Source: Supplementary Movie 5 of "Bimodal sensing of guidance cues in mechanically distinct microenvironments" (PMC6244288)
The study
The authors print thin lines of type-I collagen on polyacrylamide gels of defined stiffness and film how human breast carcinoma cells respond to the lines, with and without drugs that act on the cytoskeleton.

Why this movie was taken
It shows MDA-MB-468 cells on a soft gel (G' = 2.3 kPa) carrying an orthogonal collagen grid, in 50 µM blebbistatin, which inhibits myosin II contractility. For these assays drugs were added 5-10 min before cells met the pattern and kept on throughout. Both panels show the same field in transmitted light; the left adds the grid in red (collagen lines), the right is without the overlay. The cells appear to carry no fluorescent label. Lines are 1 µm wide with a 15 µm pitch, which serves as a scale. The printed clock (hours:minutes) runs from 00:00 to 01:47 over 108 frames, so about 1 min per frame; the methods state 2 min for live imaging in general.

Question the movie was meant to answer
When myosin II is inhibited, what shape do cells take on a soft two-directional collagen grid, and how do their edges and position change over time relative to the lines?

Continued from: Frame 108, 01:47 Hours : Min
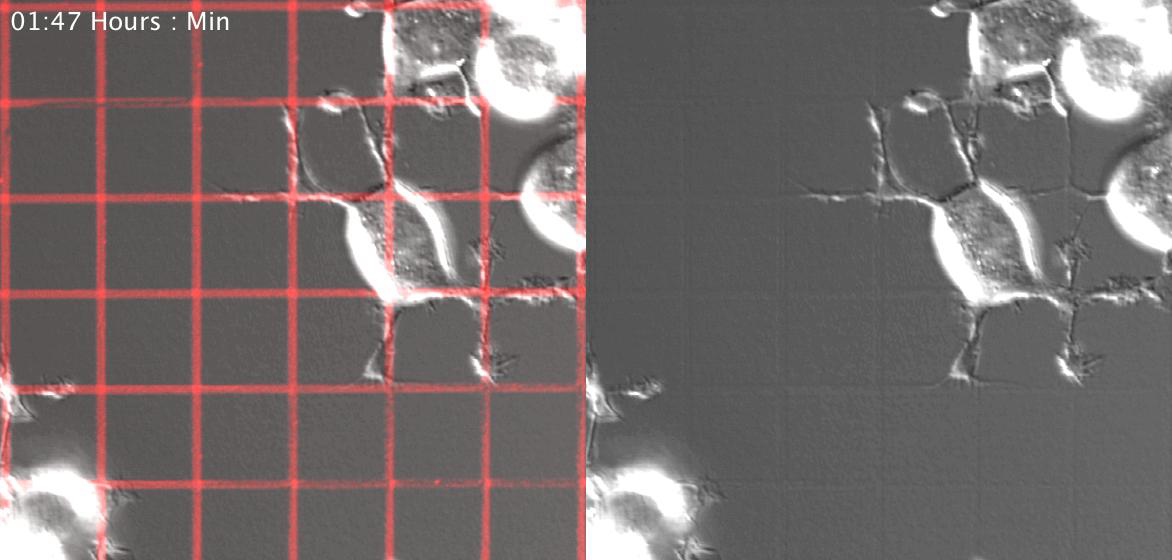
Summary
Collagen lines give the cell its footholds. Actin polymerization probably drives its ruffled protrusions, adhesion decides which last, and tension draws in unsupported edges. The central MDA-MB-468 cell starts branched over one crossing (00:00). By 00:18 one long arm has collapsed at about 6 µm/min while others fork at crossings and enclose a collagen-free square. The body bulges into that square (00:21-00:28), becomes a diamond that closes it (by 00:35), then a triangle resting on three crossings (00:49). Meanwhile a round object about 10 µm wide lands on one arm (00:19), slides to its base and merges with the body outline by 00:34. The cell then reabsorbs its rear remnant, pulls off one crossing and creeps toward the cluster at about 0.2 µm/min (01:03 to about 01:30), and holds its position to 01:47. Overall the body moves roughly 20 µm in 107 minutes, while arms extend, switch lines, bridge squares and retract within minutes. Nearby cells also branch, although the thick cluster cells stay largely rounded. Contraction inhibited by blebbistatin therefore still leaves a protrusive, mobile and tensed cell.

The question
The cell takes a branched shape: a compact body with thin arms along both line directions, forming crosses and T's at crossings. Arm edges mostly follow collagen, while long body edges span bare gel, curving inward at first between arms (00:00), straight at 00:49 and mainly outward by 01:12-01:47. The body leaves its original crossing (00:00), occupies half a square (00:49) and ends straddling the next line (01:47). The movie answers the descriptive question clearly for this cell, but the overall question only partly: one cell is followed closely, and the movie itself has no control. Among the study's companion movies, untreated cells on a stiff grid spread compactly without long thin arms, whereas a blebbistatin-treated cell on a stiff grid also branches and crosses several squares in 54 minutes. This links the branched shape to the drug more than to softness, but the study's movies show no untreated cell on a soft grid to settle it.

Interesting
First, tension persists in the drug: the lower arm straightens across a corner (00:32-00:35), and the upper arm does so by 01:36. Membrane tension or incompletely inhibited myosin could supply it. I am confident of the straightening, not its source. Traction microscopy, myosin II knockdown and membrane-tension measurements would separate these.

Second, a ruffled branch regrows around 01:06 where only a thin fibre remained. Retraction fibres may preserve adhesions that restart protrusion, but collagen alone could guide regrowth. My confidence is low to moderate. Imaging labelled actin and paxillin, and comparing regrowth with and without remaining fibres, would test this.

Third, the body spreads across one bare square after arms frame it (00:10-00:35), suggesting that protrusions build supports for cytoplasm to move between. I am moderately sure of the sequence, less of cause: it happened once, and the round object merging at 00:28-00:34 may have added to the spread body. Laser-cutting one side of the frame, or inhibiting Arp2/3, would test whether it is needed.

